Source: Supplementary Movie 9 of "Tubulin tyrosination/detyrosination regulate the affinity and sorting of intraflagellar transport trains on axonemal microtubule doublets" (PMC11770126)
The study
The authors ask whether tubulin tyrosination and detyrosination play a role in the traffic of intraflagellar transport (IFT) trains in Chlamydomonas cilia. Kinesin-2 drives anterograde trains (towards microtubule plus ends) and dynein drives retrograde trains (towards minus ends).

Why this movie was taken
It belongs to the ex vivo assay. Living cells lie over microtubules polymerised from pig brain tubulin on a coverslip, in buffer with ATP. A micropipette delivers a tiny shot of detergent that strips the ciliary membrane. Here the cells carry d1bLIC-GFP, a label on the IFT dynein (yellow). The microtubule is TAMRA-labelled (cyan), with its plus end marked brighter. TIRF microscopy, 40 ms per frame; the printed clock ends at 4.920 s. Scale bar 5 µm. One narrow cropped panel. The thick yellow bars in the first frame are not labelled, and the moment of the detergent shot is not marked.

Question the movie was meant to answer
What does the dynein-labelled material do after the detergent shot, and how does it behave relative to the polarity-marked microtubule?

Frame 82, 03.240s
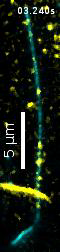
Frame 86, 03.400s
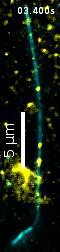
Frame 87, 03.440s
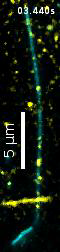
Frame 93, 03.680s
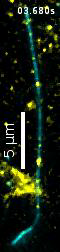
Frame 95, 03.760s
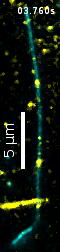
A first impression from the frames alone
A single processive train slows progressively to about half its speed without dimming or reversing. Seen: by my estimate from the scale bar, the train runs at about 2.2-2.3 µm/s from 1.7 to 2.9 s, about 1.7 µm/s from 2.9 to 3.8 s and about 1.2 µm/s to the end, always away from the plus end. The decline starts about 1 s before it meets any punctum on the track. It looks as bright at the end as before, or slightly larger. Inference: a gradual decline in a run this long suggests a changing motor state, such as falling local ATP, loss of dynein activators, detergent reaching the motors, fewer engaged dyneins or a trailing load. A change in the lattice along the microtubule is also possible. In an intact cilium trains normally keep a fairly steady pace.

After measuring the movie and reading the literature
A freed transport train loses half its speed
One dynein-carrying transport train, released from an algal cilium, walks steadily along a microtubule and then loses about half its speed in roughly two drops without turning back; the cause is untested, and the paper's own kymograph of this train already shows the bend.

When detergent strips a cilium, transport trains spill onto nearby microtubules and some keep walking. What cannot be tested here should come first: why this one slows. There is no motor count, no ATP change and no second train on this stretch, and the clip ends before any stop.

The slowing itself is real. The train holds 2.37 ± 0.02 µm/s to 2.9 s, then averages 1.76 ± 0.04 and finally 1.19 ± 0.03. Artificial spots of constant speed, tracked the same way, stayed constant in 12 of 12 runs, and a fixed spot barely drifted. 'Progressive' is too smooth a word: two drops, near 3.1 and 4.1 s, with a partial recovery between them, fit better. Brightness shows no trend, but clipping would hide a modest loss.

How common is it? Of four retrograde trains tracked in two movies, two slow clearly, one mildly and one hardly. One anterograde train in Movie 8 does not. In Movie 4 three trains share a microtubule and a shot, yet only one falls abruptly, to 0.9 µm/s, where the others pass at about 2.4. A shared clock, such as falling ATP, is therefore unlikely; the droplet also holds 1 mM ATP.

I favour a change in the train's own motor team, at about 50%, but several measurements weaken any claim of run-down. Movie 4 trains that keep going also swing between about 1.2-1.7 and 2.8-3.2 µm/s over 17 frames, so the first drop may be ordinary variation. The second drop starts about 0.4 µm before a static punctum beside the track, so drag or an obstacle is about 30%. The microtubule label brightens just where the first drop begins, although it is uneven elsewhere too; a lattice or overlap effect is about 10%.

The paper already prints this train: its kymograph in Fig. S8B bends, and Fig. S7A shows another train decelerating smoothly before it detaches, which does not look stepwise. The authors report halting after 2.7 ± 2.1 µm and suggest obstacles or lost motor activity, but plot one average speed per train. I did not view Figs. S5, S6 or S9. Speed changes within dynein-1 runs are studied, and worm IFT-dynein slows in the transition zone. What is left is a measured, unremarked detail: some freed trains slow within a run. Tracking the authors' 633 trains up to their halt would show whether it is the rule.

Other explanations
1. Obstacle, unlabelled debris, tether or surface drag: about 30%. For: the second drop starts about 0.4 µm before a static punctum; a tether is also train-specific. Against: nothing visible at the first drop. The FMG1-B, RSP3 and IC2 controls show no landing but test only those three proteins.
2. Lattice or microtubule overlap: about 10%. For, and against my reading: the microtubule label is dimmer at y=96-108 (56-65) and brighter at y<=90 (77-111), and the first drop is at y=95; however, it is uneven elsewhere too (71-92 at y=114-132), where the train ran steadily. Only one train crossed this region, so it cannot be tested here. Movie 4 speaks against it only on another microtubule.
3. Detergent: about 4%. Dose diluted more than 1:10^9 in bulk and falling from the needle; slow dissociation begun by the shot remains possible.
4. Local ATP fall: about 2%. Droplet has 1 mM ATP; small molecules equalise over micrometres in milliseconds (general knowledge); Movie 4 B keeps about 2.3 µm/s to 7 s.
5. Light damage: about 2%, untested.
6. Tracking, scale, drift or timing artefact: about 1%.

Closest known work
Nearest: PMC11770126 (source, opened): same train plotted in Fig. S8B, halting reported. Left as new: only that the speed loss inside the run is measured and pointed out.
PMC5331336 (opened): worm IFT-dynein trains keep fairly constant retrograde speed and slow in the transition zone; in vivo and position-dependent.
PMC3679542 (opened): Chlamydomonas trains pause rarely in cilia and slow when hauling a bead; external load.
PMC5662288 (opened): processive Chlamydomonas trains, retrograde 3.0 ± 0.7 µm/s; within-run slowing not in passages read.
PMC9817212 (opened): velocity change points within runs, including dynein-dynactin-BicD2, in vitro; dynein-1.
PMC8396316 (opened): dynein-1 teams whose number of bound motors fluctuates along a run; nanoparticles.
PMC10662051 (abstract only): vesicle runs, pauses and reversals in a minimal system.

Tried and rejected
First path fit was captured by the scale bar and discarded. Constant speed rejected. Tracking artefact rejected with injected spots. Dimming: no trend, but noisy and clipped. A shared clock is unlikely from Movie 4. A lattice cause was not rejected for this microtubule. 'Slows before stopping' was dropped because no stop is seen here. Light-damage search gave nothing usable.

